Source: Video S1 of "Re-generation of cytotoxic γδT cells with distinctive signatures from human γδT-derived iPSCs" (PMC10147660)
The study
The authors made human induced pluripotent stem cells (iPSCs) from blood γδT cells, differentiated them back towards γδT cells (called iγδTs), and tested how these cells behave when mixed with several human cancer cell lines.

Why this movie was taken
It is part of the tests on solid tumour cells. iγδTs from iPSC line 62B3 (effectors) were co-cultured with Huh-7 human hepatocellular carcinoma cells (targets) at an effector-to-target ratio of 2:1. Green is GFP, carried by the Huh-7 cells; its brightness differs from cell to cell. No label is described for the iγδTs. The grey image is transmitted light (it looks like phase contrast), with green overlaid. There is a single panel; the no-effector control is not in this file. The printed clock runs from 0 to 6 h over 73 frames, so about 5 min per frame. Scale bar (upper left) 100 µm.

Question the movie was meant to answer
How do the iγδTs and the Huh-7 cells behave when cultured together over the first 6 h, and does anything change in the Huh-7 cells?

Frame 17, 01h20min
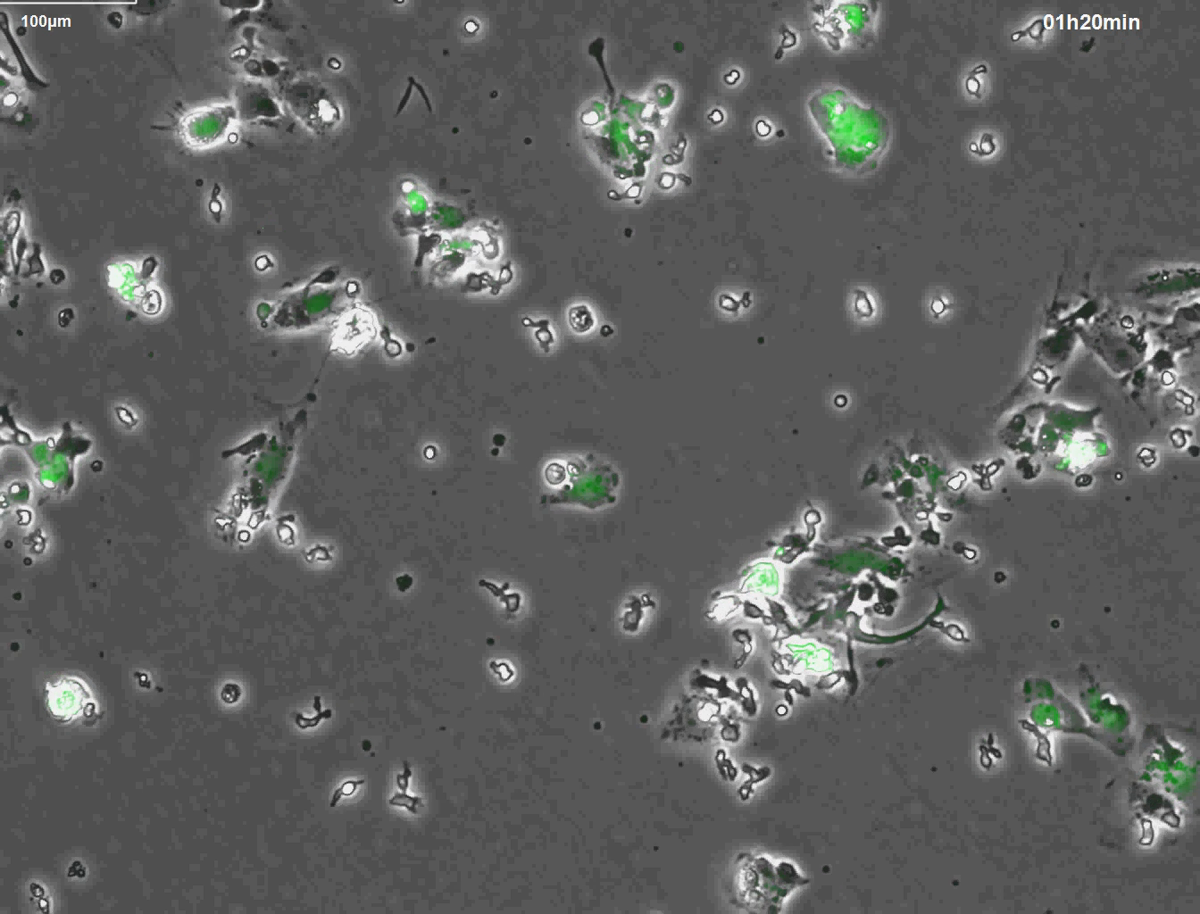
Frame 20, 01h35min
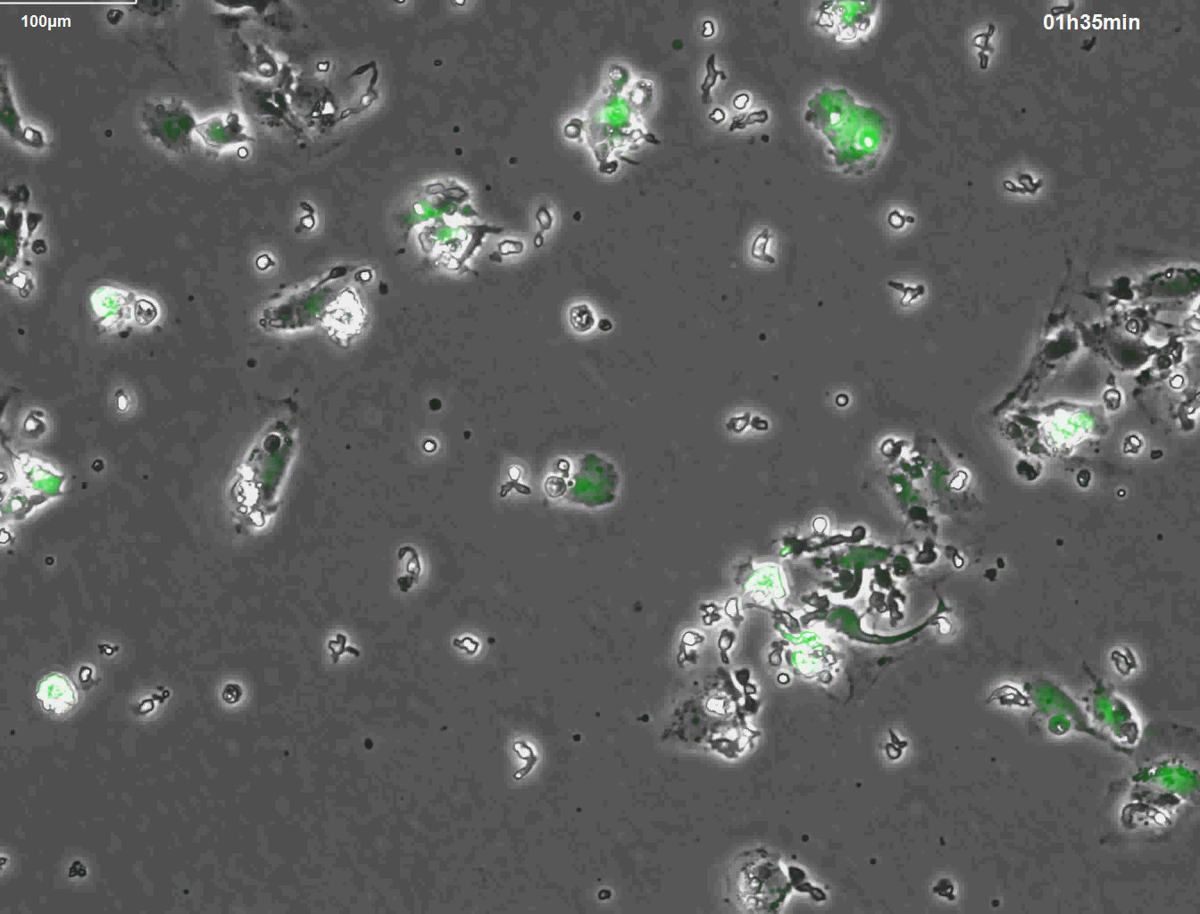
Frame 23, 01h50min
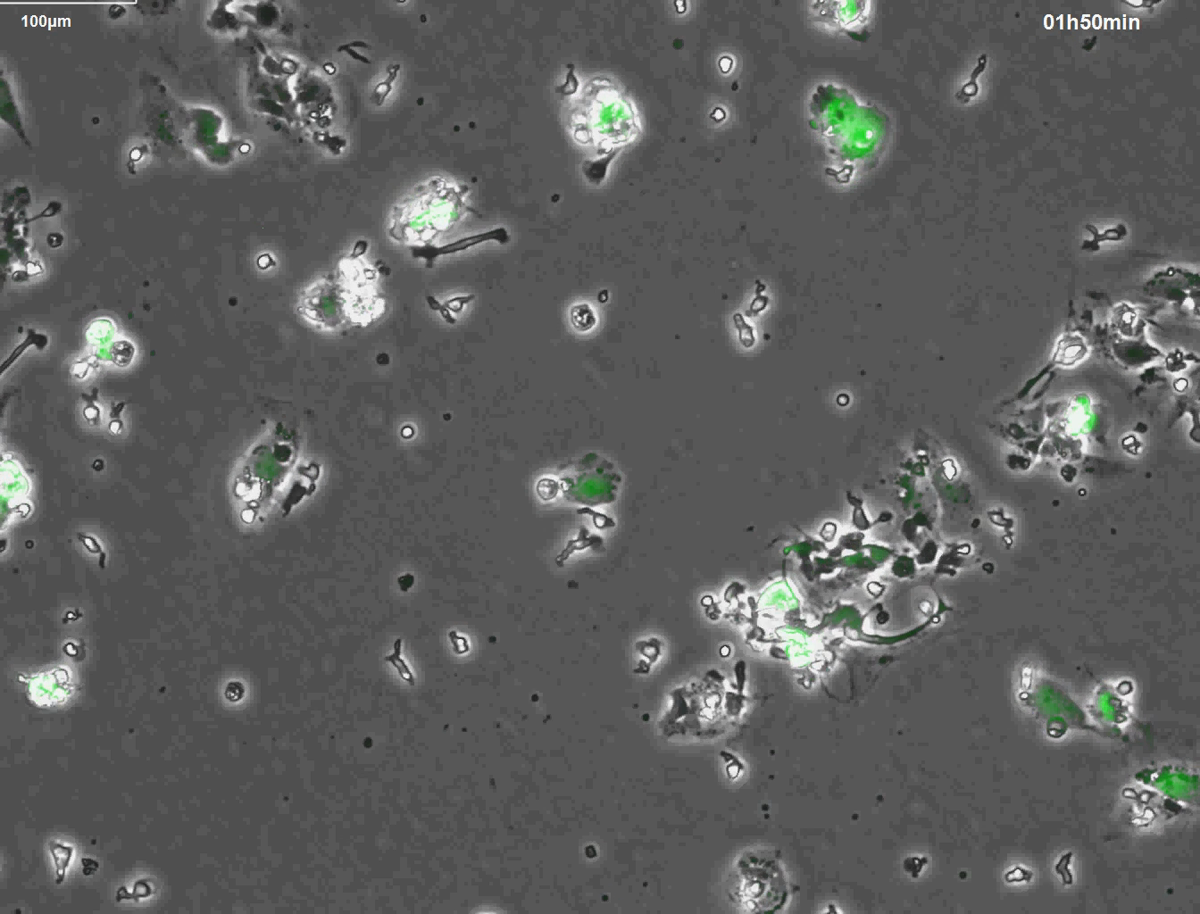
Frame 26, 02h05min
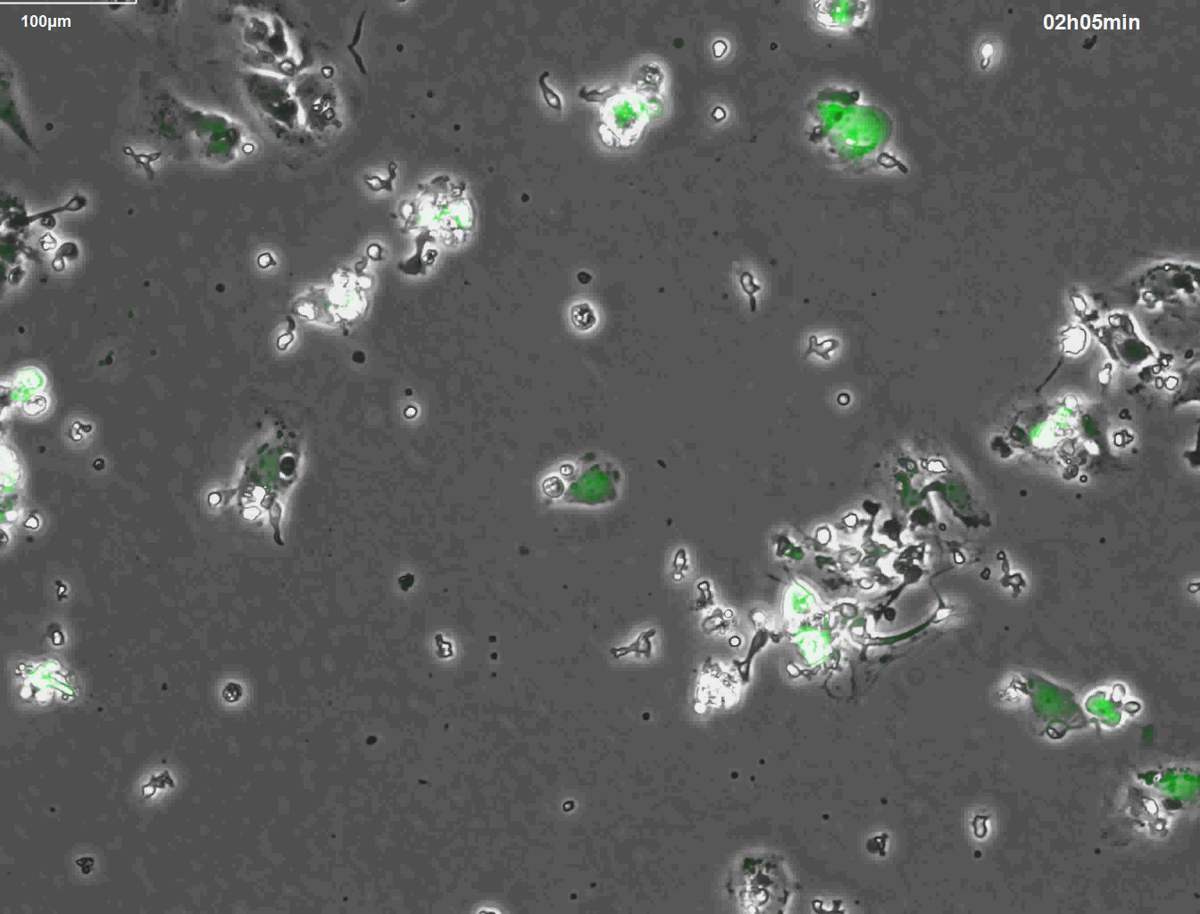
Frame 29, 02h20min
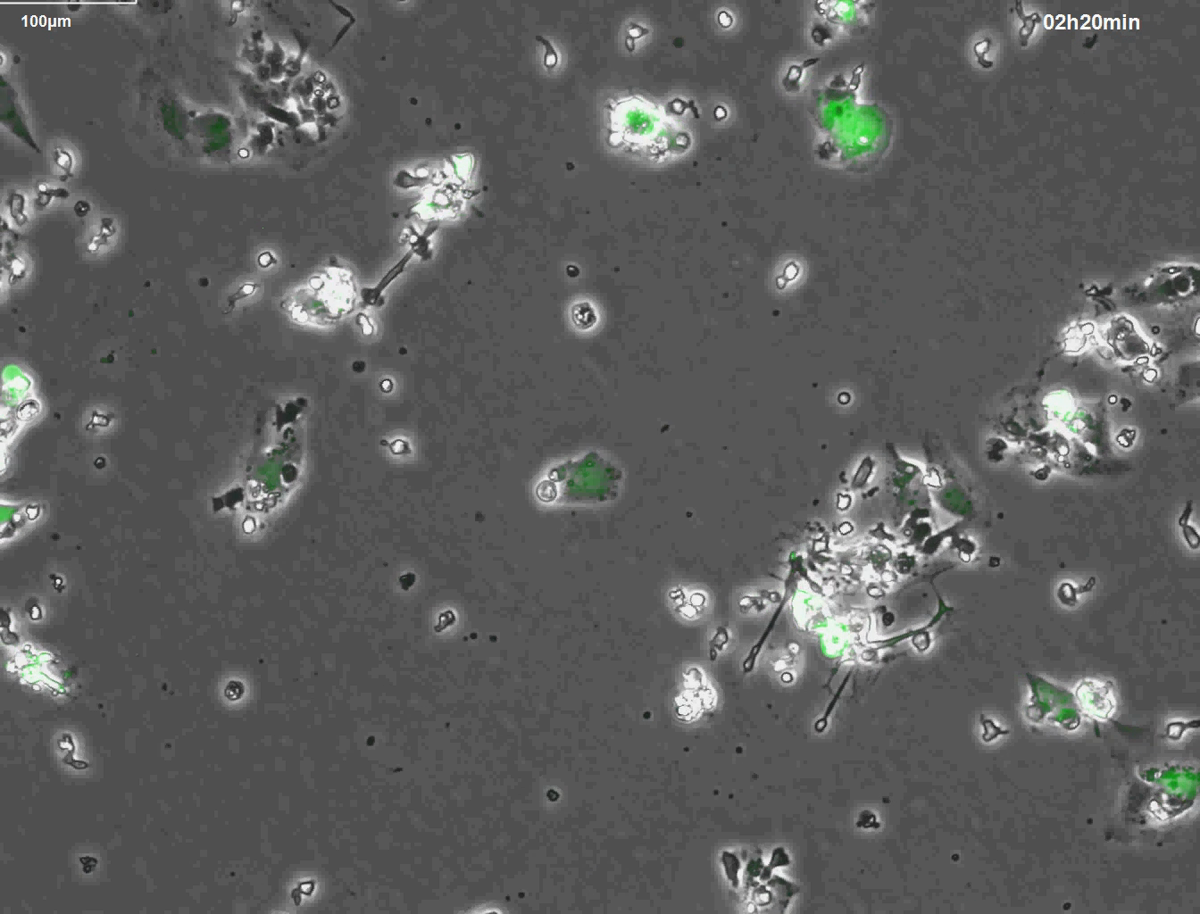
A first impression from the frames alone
A collapsed tumour cell travels about 90 µm with a polarised iγδT on its leading side and docks on another collapsed target. Seen: after about an hour in one place, the collapsed body leaves GFP-positive specks behind. It moves about 90 µm between 01h45min and 02h05min (roughly 4-5 µm/min) and stops at another iγδT-covered mass. A polarised small cell is on its front, and other loose material nearby does not obviously make the same shift. Known: 4-5 µm/min is within the crawling range of lymphocytes. Inference: once adhesions fail, an iγδT that cannot let go may tow the whole corpse, so killing would also relocate tumour debris and antigen. Drift or medium flow remains possible.

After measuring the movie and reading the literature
Killer T cell may drag a collapsed tumour cell
One of six collapsed liver-cancer cell bodies that could be followed moved about 84 µm in 20 minutes behind a small elongated cell, most likely a killer T cell dragging it, and came to rest against another T-cell-covered clump.

What is untested comes first. The movie has no effector-free corpse, no labelled effector, no death dye and no force measurement, so who moves the body, and how, is inferred.

The movement itself is real. A GFP-positive Huh-7 cell collapses at frames 10-11 and wobbles near its place for about an hour, with one earlier 28 µm step. From frame 22 to 26 it travels 84 µm in 20 min, fastest at 8 µm/min (87 µm by a second segmentation). It stops at a T-cell-covered mass at the left edge and stays there to the end. Specks of GFP remain along the path, and a round GFP-negative cell rides along.

Is it dragged? A small elongated cell lies ahead of the body in all four intervals, within 10-52 degrees of the next step, and an automatic measure agrees (cosines 0.49-1.00). The field is steady. Small debris drifts up-left, while the body goes down-left, and drift explains under 10% of the path.

Is it general? Only weakly. Of six isolated collapsed masses, one moved more than 50 µm in 20 min; the next reached 47 µm. All steps over 12 px together lean toward the side with more small-cell signal (mean cosine 0.28, 71% of 82 steps positive), but only one of six masses stands clearly beyond its shifted null. My second example, mass B, did not hold: on its way back the signal lies opposite to the movement (cosines -0.79 to -0.98). Another mass had cells on taut stalks and was not hauled. Having attached cells is therefore not enough.

The best explanation for this one event is dragging by an attached crawling cell, probably an iγδT, at about 65-70%. Late pulling by cells of the docking mass, and recoil or motility of a target that is not yet dead, remain open. 'Cannot let go' and spread of antigen are not supported by this movie.

The paper reports contact and 'peeling off', and Figures 3C and S3C show separate clumps at 12 h, without describing transport. Dragging is known: NK cells, in particular activated ones, occasionally dragged targets after conjugation (data not shown). What is left is one tracked case with a probable iγδT and a collapsed solid-tumour target, ending against another target: a new case of a known kind.

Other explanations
1. Flow or debris drift as main cause (about 8%; minor contribution likely). For: mean debris drift leftward and one nearby dot stepping (-32,+8) px in 23->24. Against: total drift is up-left and under 10% along the path; other collapsed masses did not make this move.
2. Pull from cells of the docking mass (about 13%, or a late contribution). For: a cell lies between body and mass at f24 and the end of the path aims there. Against: no strand visible when the run starts in f22-23.
3. Recoil of retraction fibres or motility of a still-living target (about 7%). For: it already moved 28 µm at 19->20, a lower-right target keeps a green tail, and no death dye was used. Against: no fibre along this bending path.
4. Push by trailing cells or the passenger (about 4%). Against: passenger round; no small cell stays behind the body.
5. Tracking error: excluded by eye and by two segmentations.

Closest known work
Nearest: PMC3945532 (passages read). Human NK cells with 293T targets: an 'attachment' phase in which the NK cell seeks to migrate, and NK cells, in particular activated ones, 'dragged target cells along after termination of the conjugation phase (data not shown)'. Same: lymphocyte drags its target after the contact phase. Differs: NK not iγδT, microwells, no track shown, target fate not given in that sentence. Left as new: one tracked haul of a collapsed solid-tumour cell by a probable iγδT, ending in lasting contact with another target.
PMC10533871 (passages read): with HMBPP-treated targets, more than half of γδ T cells never detached in 16 h; no dragging in the passages.
PMC8008054 (passages read): NK detachment after killing; no dragging found.
PMC8410835, PMC5814191, PMC5360706, PMC3464457, PMC6650390 (keyword reads): nothing on dragging in matching passages.

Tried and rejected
Stage jump: excluded. Template tracking of single debris: mostly poor matches, replaced by field-wide debris drift, itself nearest-neighbour and only usable as means (checks gave nothing). Mass B as a repeat with a leader on both legs: withdrawn; the outward leg is mixed (0.57, -0.89, 1.00, 0.34, 0.86) and the return leg is against it. Its reversal still speaks against steady flow for B itself. Lower-right doublet: moved 62 px but keeps a green tail, not counted. Object at (1083,435): linking error, body only wobbles. A check tracks in merged clusters not counted.

